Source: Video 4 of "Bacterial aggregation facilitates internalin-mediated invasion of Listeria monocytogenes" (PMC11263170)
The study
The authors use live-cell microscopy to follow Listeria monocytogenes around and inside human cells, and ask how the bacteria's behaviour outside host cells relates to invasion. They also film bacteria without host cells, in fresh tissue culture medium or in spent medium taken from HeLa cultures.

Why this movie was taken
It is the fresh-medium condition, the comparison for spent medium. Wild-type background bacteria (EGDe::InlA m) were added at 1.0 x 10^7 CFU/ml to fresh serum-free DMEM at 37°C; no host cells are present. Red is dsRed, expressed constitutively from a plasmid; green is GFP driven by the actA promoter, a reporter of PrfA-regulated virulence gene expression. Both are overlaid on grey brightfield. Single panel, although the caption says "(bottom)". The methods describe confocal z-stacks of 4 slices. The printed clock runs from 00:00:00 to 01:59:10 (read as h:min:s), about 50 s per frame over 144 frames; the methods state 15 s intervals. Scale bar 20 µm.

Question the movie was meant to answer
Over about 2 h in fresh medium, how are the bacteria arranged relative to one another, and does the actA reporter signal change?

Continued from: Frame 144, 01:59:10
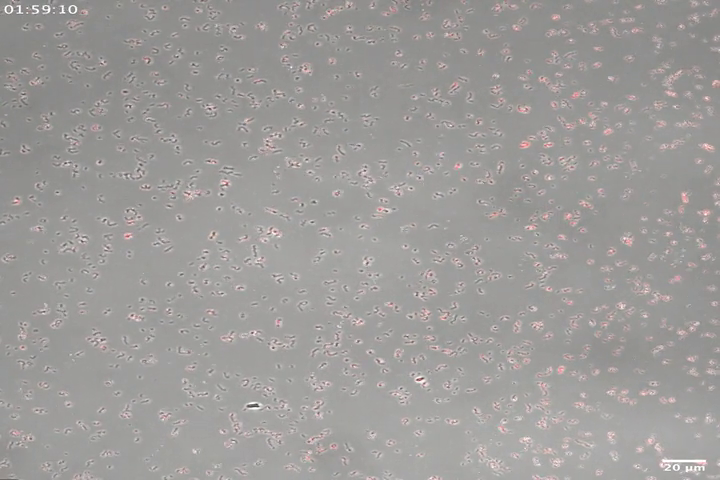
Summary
Free-living Listeria in fresh medium settled onto the dish floor, attached durably and grew there. At 00:00:00 they were mostly scattered singles and pairs. By 00:15:50 rods were filling gaps one by one while residents held position. Bright dsRed-positive travellers sharing a heading at 0.2 to 0.7 µm/s point to a slow current. At 00:30:00 about 70 rods appear at once as the whole field shifts and dims, so roughly nine minutes of settling were probably not recorded. Rods followed in place lengthened from about 2 µm near 00:32:30 to about 4 µm by 01:20:00, bending into arcs and V-shapes. From about 01:21:40 several of these lost one half and left a short rod, which fits daughters separating. Settled objects rose about six-fold by 01:59:10. From other work, PrfA becomes fully active in the host cytosol, promoting actA expression. Here actA-promoter GFP never rose convincingly across the population, consistent with weak PrfA activity.

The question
The bacteria became crowded without forming compact aggregates. They were sparse at 00:00:00 and a patchy layer by 00:30:00; by 01:35:00 many were in short rows and small loose groups. New cells landed near residents no more often than chance, so crowding and growth are enough to explain most contacts. The study's spent-medium movie looks different, with compact clumps and strong reporter signal within the same two hours. The reporter question is answered for the population: no such rise is visible in fresh medium. Mixed tints in a few dsRed-positive groups, such as from 01:50:50, remain ambiguous in the merged image. Low PrfA output fits the loose grouping, but this movie alone cannot link the two.

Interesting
First, growth both builds groups and returns cells to the liquid. At least five bent residents lost about half of themselves after 01:20:00. I am fairly confident these are separating daughters, less so that they re-settle. Film at shorter intervals, and compare with bacteria held bacteriostatic or with floating cells washed away after 30 minutes.

Second, newcomers seem to ignore residents: about 11% stopped within 4 µm of one in the first half hour, as for random points, and later periods agree. Yet once settled, most stay, and one bright body held for about 38 minutes before fading from its place. This suggests that cells stick to the dish more than to one another. Measure capture and release in controlled flow, comparing wild type with actA and flagellin mutants and with inert beads of similar size.

Third, dsRed varies strongly between bacteria despite constitutive expression. Plasmid copy number or loss could explain this, and could hide reporter-positive cells if GFP is on the same plasmid. Confidence is low, because focus differs across the field and probably contributes. Plate with and without selection, use a chromosomal marker, and image flat, in-focus fields with separate channels.

